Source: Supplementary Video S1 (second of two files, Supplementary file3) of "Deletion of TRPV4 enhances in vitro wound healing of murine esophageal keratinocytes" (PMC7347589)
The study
The authors culture primary esophageal keratinocytes from wild-type and TRPV4-knockout mice and use an in vitro wound healing assay to test what TRPV4, a calcium-permeable cation channel, does in cell migration and proliferation. Cells are grown to confluence in 2-well culture inserts; removing the insert leaves a cell-free gap, nominally 500 µm wide, without scratching.

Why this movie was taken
It is part of the basic comparison of the two genotypes. Video S1 comes as two files, wild-type and TRPV4-knockout. This file is probably the knockout, judging only by file order; no genotype label is seen in the frames supplied. Single greyscale transmitted-light view, with no fluorescent marker. The paper says images were taken every 15 min for 72 h after insert removal; the printed clock runs from about 0 to 71.5 h over 144 frames, so about 30 min per frame here. Scale bar 200 µm.

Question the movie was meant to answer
How do the keratinocytes and the cell-free gap between them behave over three days after insert removal?

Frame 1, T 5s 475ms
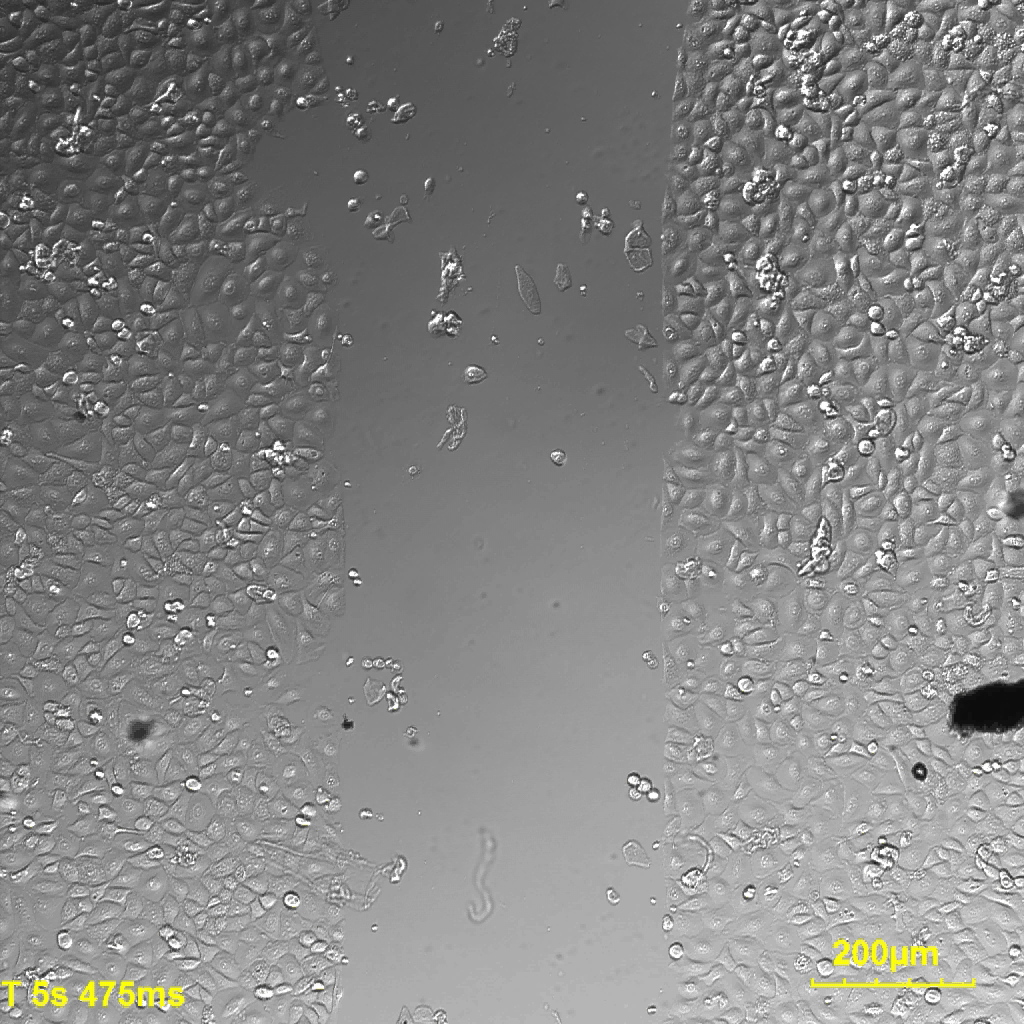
Two sheets of mouse esophageal keratinocytes, the cells that line the esophagus and renew it from a proliferating basal layer, face each other across bare substrate. In culture, such cells hold together through adherens junctions and desmosomes and grip the substrate through integrins. When a sheet gains a free edge, the border cells normally lose contact restraint on that side, extend actin-driven lamellipodia and pull their neighbours along, while division supplies more cells. TRPV4 admits calcium, which can influence junctions, the cytoskeleton and cell-cycle entry, so comparing genotypes asks whether the channel speeds or restrains closure. This file is probably the knockout, but nothing in the image confirms that.

The system is at its starting state. Both sheets are nearly confluent, with polygonal, cobblestone-like cells whose nuclei and nucleoli show by refraction. Their borders still follow the insert wall, almost straight and about 400 µm apart by the scale bar, apart from a notch in the upper part of the left sheet. No broad lamellipodia are obvious at the edges, so migration has probably barely begun. Bright round cells and clumps on the sheets could be mitotic, dying or loosely attached; one frame cannot separate these. The few cells and fragments in the gap are probably strays left when the insert came off.

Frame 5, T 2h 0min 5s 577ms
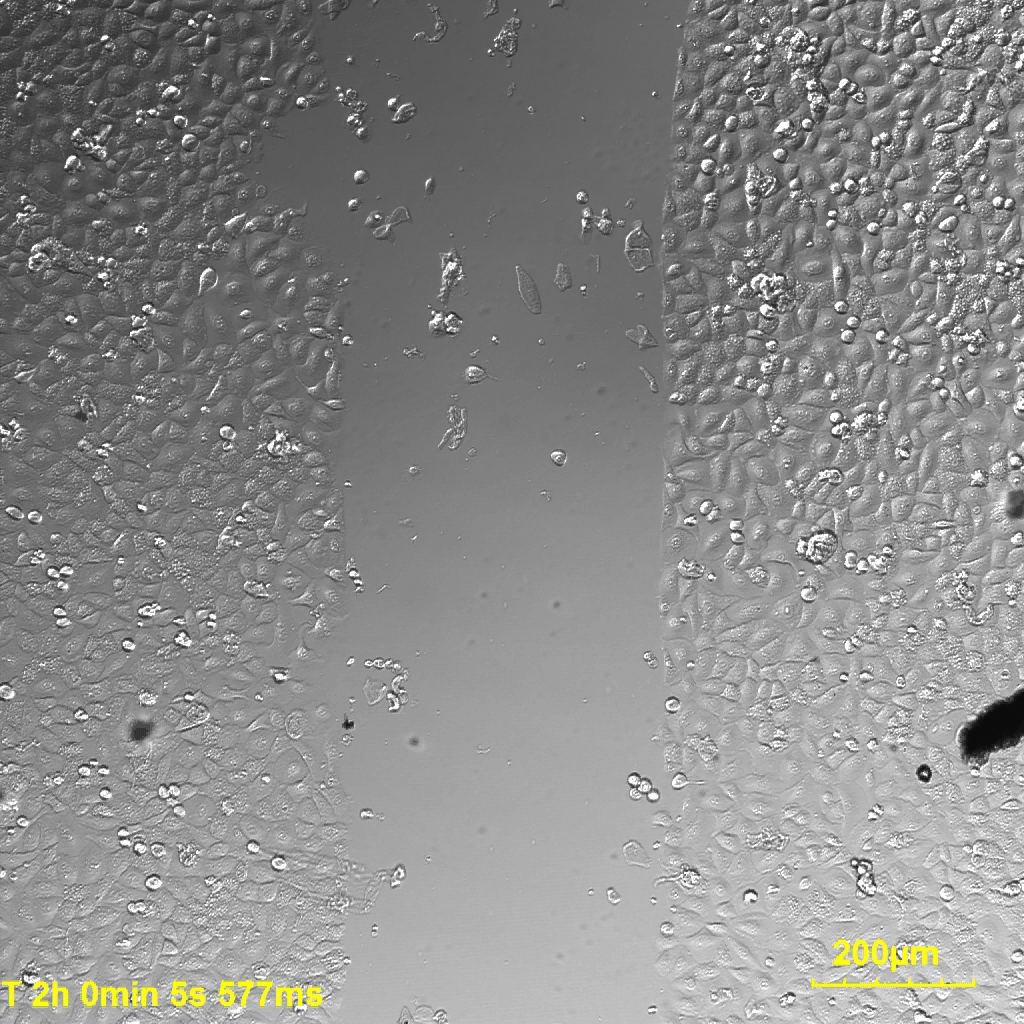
The sheets have begun to turn over and rearrange internally before they advance. After two hours both borders still lie almost where the insert wall left them, with no broad lamellipodia, so the border cells have probably not yet built the polarised actin and new integrin adhesions needed to pull on the bare substrate. In other epithelia, a lag like this is common after a barrier is lifted.

Behind the edge, the keratinocytes shift and change shape against their neighbours, so their junctions must be giving way and re-forming. More bright round cells now dot both sheets. Near the right border, two single round cells have each been replaced by a close pair within about 30 minutes, as expected of mitosis. That makes division the likely explanation for at least some of the round cells, though others may be dying or detached. The strays in the gap barely move or spread, so they contribute nothing to closure yet.

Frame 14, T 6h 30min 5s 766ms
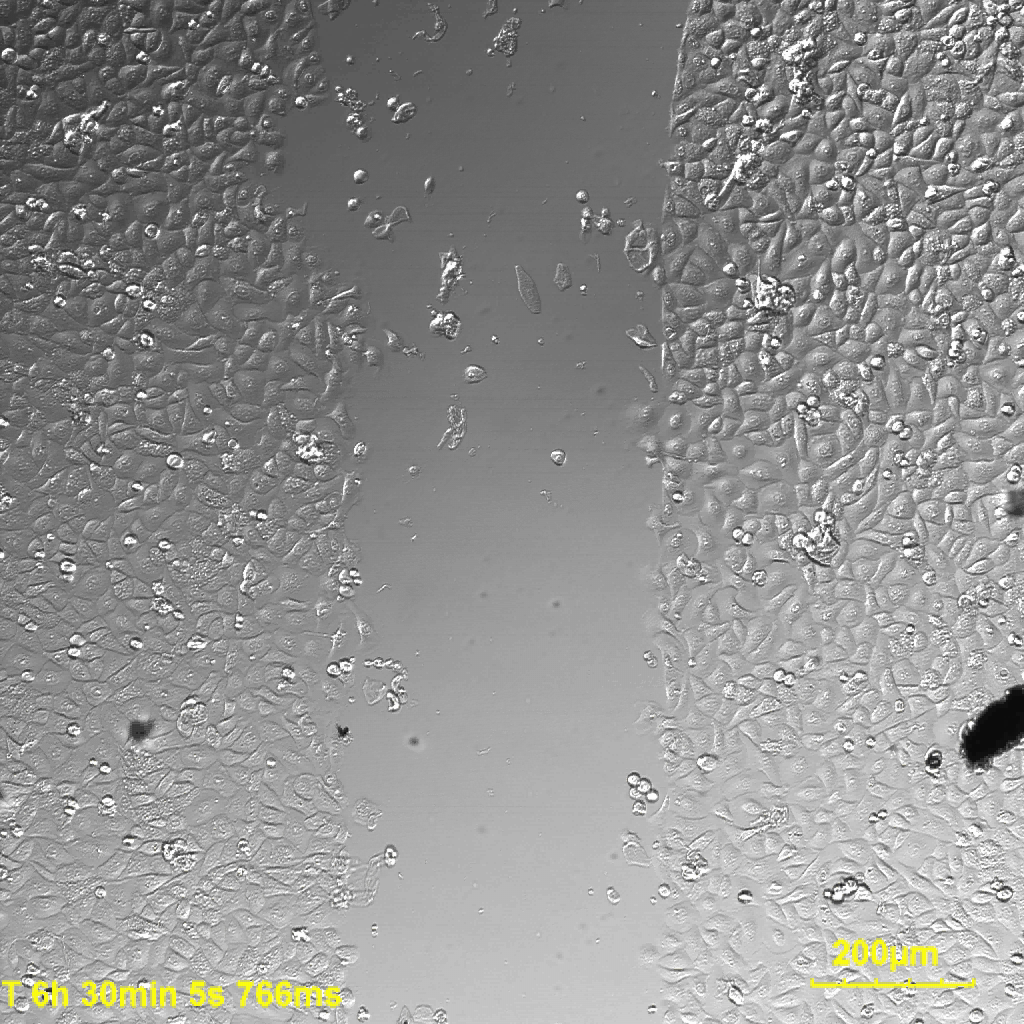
The border cells are starting to move, but the advance is patchy and slow. From about 4 h, cells along the middle and lower right border push out low, thin-edged bumps that persist, probably early lamellipodia taking hold of the substrate. On the left, cells have made the notch shallower by very roughly 30 µm. Elsewhere the edges have hardly moved, so most of the gap remains open. The lag noted earlier is therefore ending locally, rather than along the whole front.

Deeper in both sheets, many keratinocytes have become more elongated and angular. They point in varied directions, and loose material on the right sheet, probably carried by the cells beneath, drifts slightly away from the gap. This suggests that neighbours pull on one another through their junctions without yet sharing a common direction. Round cells and close pairs keep appearing and disappearing, consistent with continued division, while the strays in the gap stay put. With no wild-type comparison here, this slow start cannot be attributed to TRPV4.

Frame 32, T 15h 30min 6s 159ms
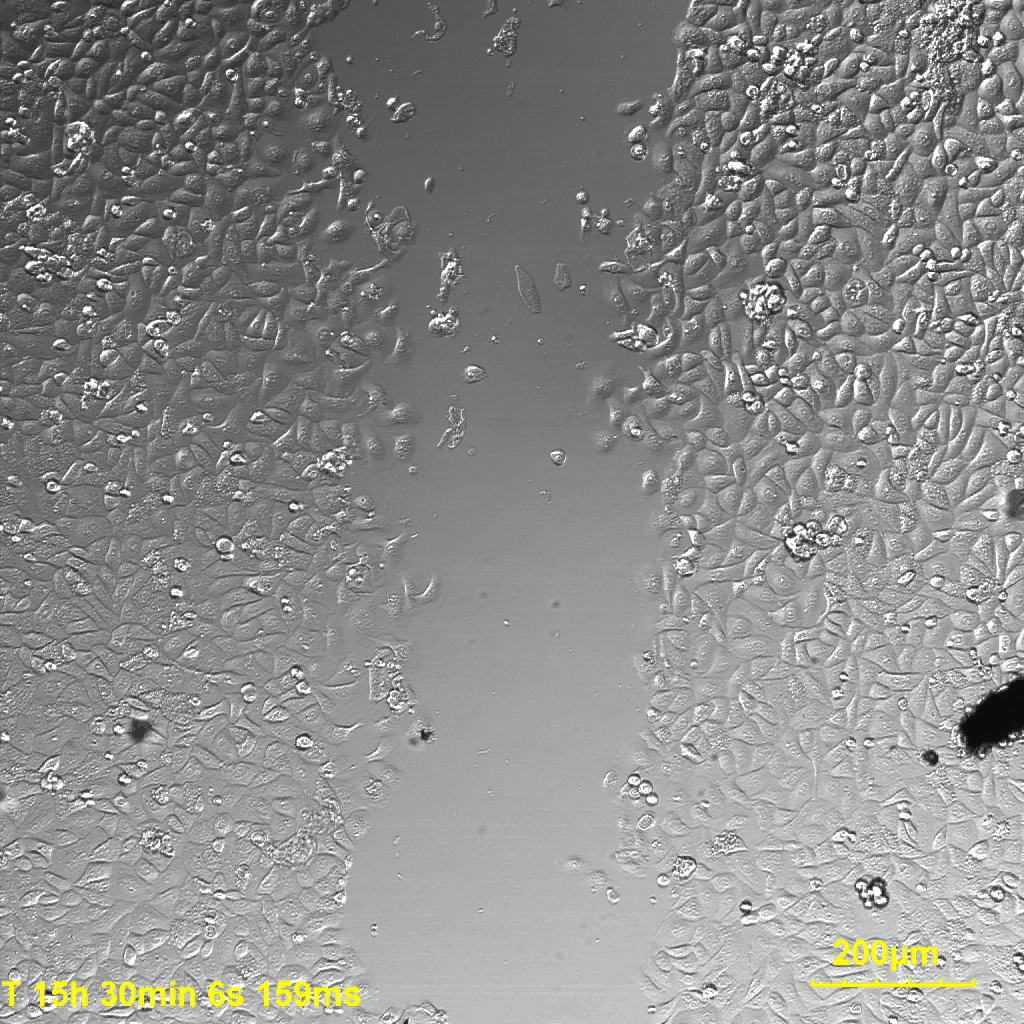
Closure is now truly under way, but the keratinocytes advance as loose groups rather than as one straight front. Between about 9 and 15 h, cells refill the upper left notch and move forward along the middle of the left border. A dark particle there, probably carried by the moving cells, travels roughly 100 µm into the gap, nearly all of it after 9.5 h. On the right, a cluster grows from the earlier bumps and reaches about 60 µm ahead. Much of the lower left border and the middle right border has hardly moved, and about three quarters of the cell-free area remains.

Front cells look more widely spaced than those behind, and some appear separate. They may be loosening their junctions as they crawl, although thin lamellae joining them could be too faint to see here. The front also makes new cells. On the left border, a flat cell rounds up at 7.5 h and is two neighbours by 8 h; a spindle just ahead of the old edge is a joined round pair at 10 h and two flat daughters by 10.5 h. Division and crawling therefore work together at the edge. The strays remain passive.

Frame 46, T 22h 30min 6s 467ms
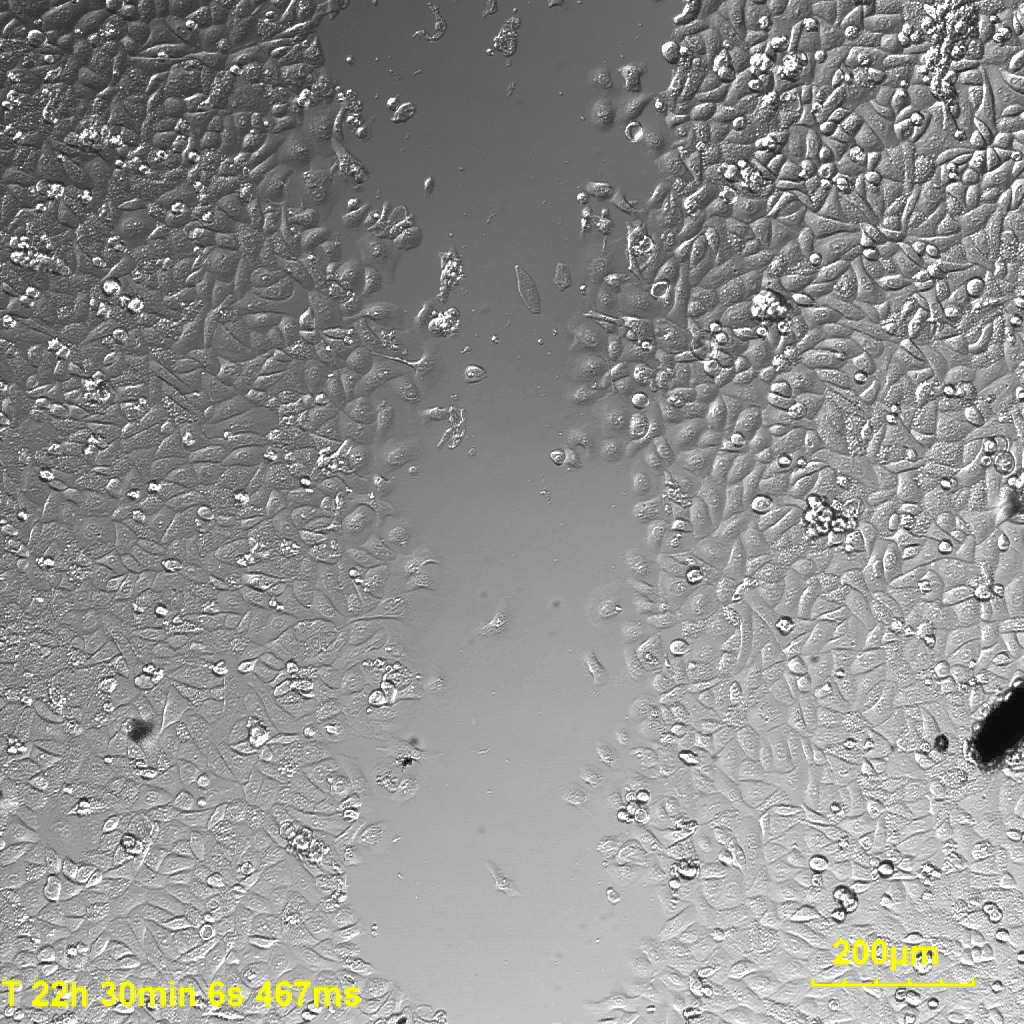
Some border keratinocytes now leave their neighbours and crawl alone, while the sheets behind them gain little ground. One cell on the middle left border elongates and pulls free, ending up roughly 80 µm further into the gap, with most of the move after 19 h. Other spindle-shaped cells appear in the lower gap, probably released from the right border. This strengthens the earlier suggestion that junctions loosen at the front.

The group advance is uneven. Loosely spaced cells on the upper right push forward by some 40 µm and the middle right border fills in more modestly, but the lower left border hardly moves. It is not idle, however: an edge cell there rounds up at 21 h, splits into a pair by 21.5 h and the daughters flatten within the next hour without moving the border forward. Entering mitosis is therefore not enough, on its own, to close the gap at that place.

The dark particle on the left front slips sideways and slightly back, so the cells beneath probably rearrange rather than pull steadily forward. Deeper on the right, attached material drifts away from the gap, so cell movement there is not all directed toward closure. The older strays remain passive.

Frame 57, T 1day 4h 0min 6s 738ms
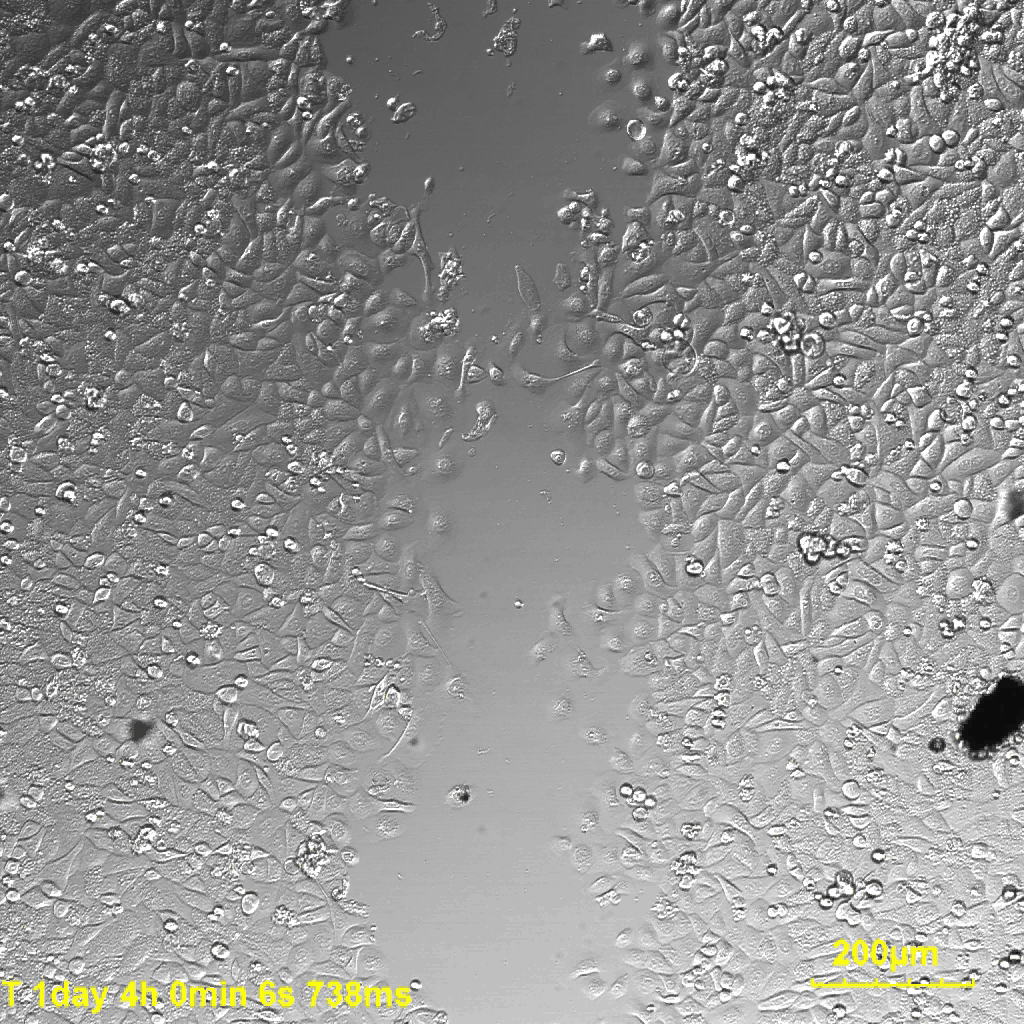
The two sheets are now close to meeting in the upper middle of the gap, where scattered front keratinocytes reach into the last open space; about half of the original cell-free area is gone. Spindle-shaped cells from both sides extend long thin processes there, leaving only tens of micrometres between them at the closest points, although the main sheet fronts behind remain roughly 150 µm apart. Drawn-out shapes like these suggest a leading end that pulls while the rear releases slowly.

Further down, right border cells spread forward by roughly 40 µm as loosely spaced individuals. The spindle cells that stood alone in the gap are no longer isolated there; at least one shifts back toward the right front and probably rejoins it, so detachment seems reversible. On the left, the dark particle moves about 70 µm into the gap, most of it after 24.5 h and fastest up to 26 h, probably carried by a crawling cell. In the newly gained strip on that side, cells round up at 24 and 26.5 h and are each two flat neighbours half an hour later, so division is adding cells behind the leaders. The lowest left border still lags, and deeper right-hand material drifts mainly along the gap.

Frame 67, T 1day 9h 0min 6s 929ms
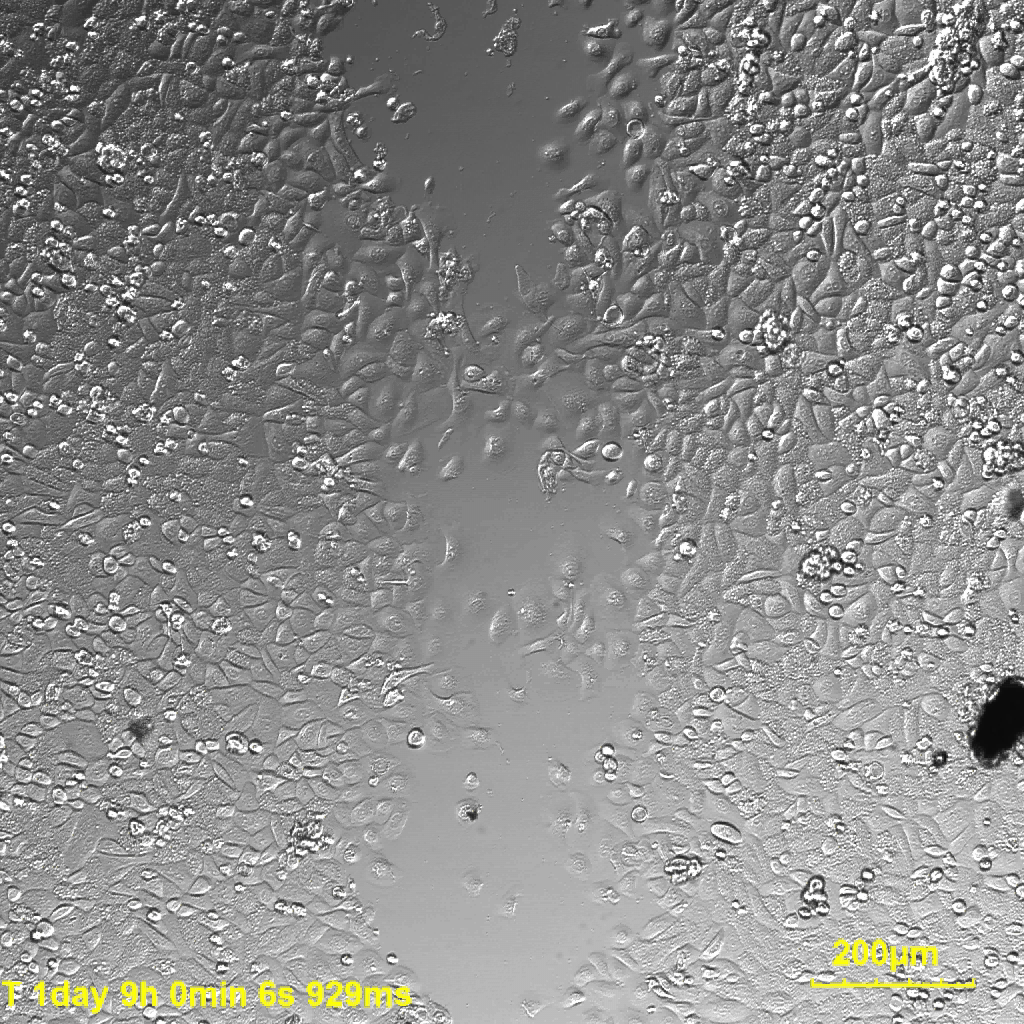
The keratinocytes have now bridged the upper middle of the gap, splitting the open space into an upper pocket and a larger lower one. Cells from both sides mingle there, and mostly after about 30 h broader, flatter cells come to occupy ground where long spindles had reached across. The spindles may have spread after gaining neighbours, or followers may have moved in. Bare substrate still shows between many of them, so this is a loose meeting; whether adherens junctions and desmosomes have re-formed cannot be seen.

Below the bridge, right-hand cells crawl out as separate individuals, the leaders gaining roughly 70 µm, and more cells now stand alone in the lower gap. One of these outgrowing cells also divides: it is elongated at 30 h, a close round pair at 30.5 h and two flattened cells by 31 h. Cells on the left border do the same at 28.5 and 31 h, so the dispersing population is growing as it spreads. Upper right cells advance by about as much as the leaders below. The lowest left border still lags. In the right sheet one clump drifts slightly away from the gap and another toward it, giving no sign of a common push from the interior.

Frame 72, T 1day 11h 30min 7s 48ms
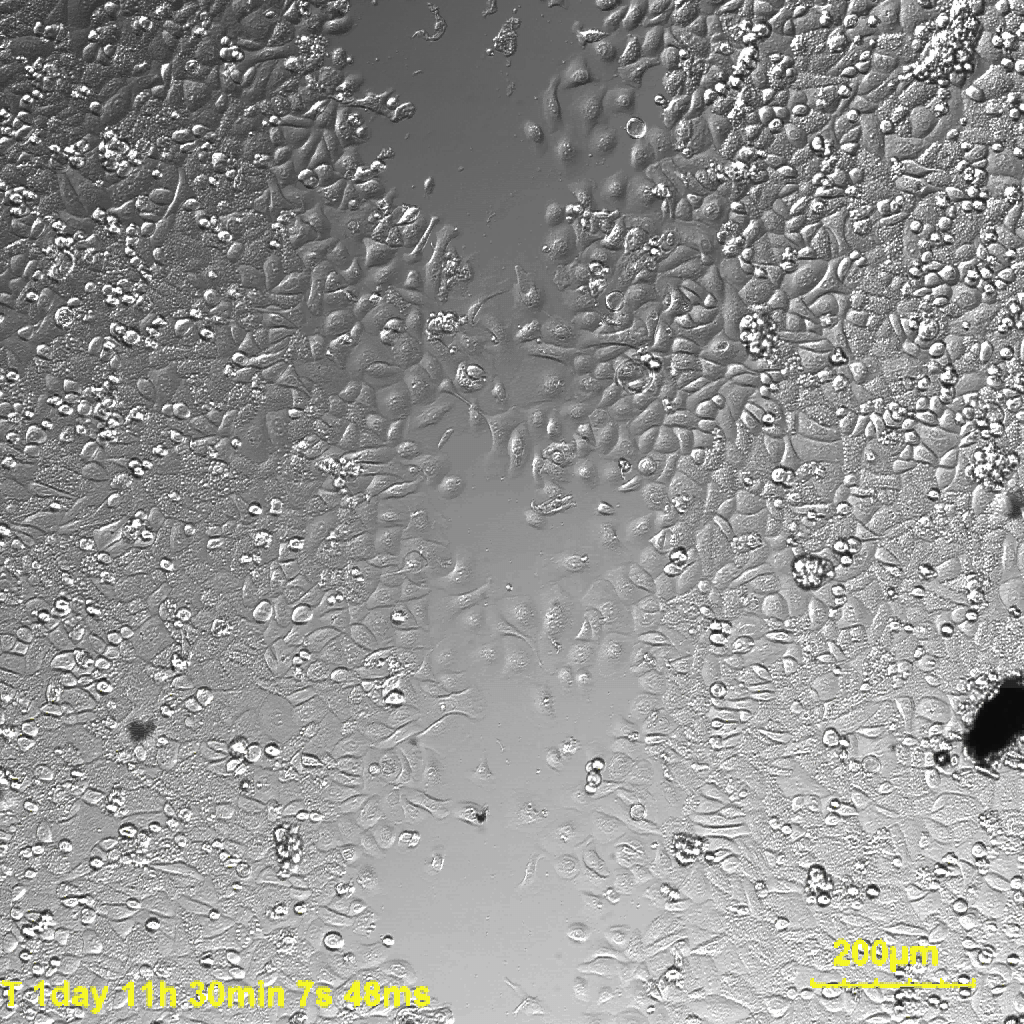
The keratinocytes are dispersing through the lower gap and setting up a second crossing, while the upper bridge stays loose and gains little. Individuals that were bunched near the right side now stand further apart, the nearest within very roughly 50 µm of the left front. Opposite and just below them, left border cells reach out as long spindles, mostly in the last hour, so the lag on that side is easing, though the lowest stretch is still behind. In the upper right, a loose group flattens and its leaders gain about 30 µm, leaving bare substrate behind them.

The left front is also dividing. A flat cell there rounds up at 34.5 h and is replaced by two flat, facing daughters by 35 h; nearer the bridge another rounds up at 35 h and is already pinched in two at 35.5 h. Rounding, cleavage and spreading within about an hour identify these as mitoses, so cells near the front can proliferate as well as migrate. In the right sheet one clump drifts about 15 µm toward the gap while others move mainly along it, so movement in the sheet interior remains uncoordinated.

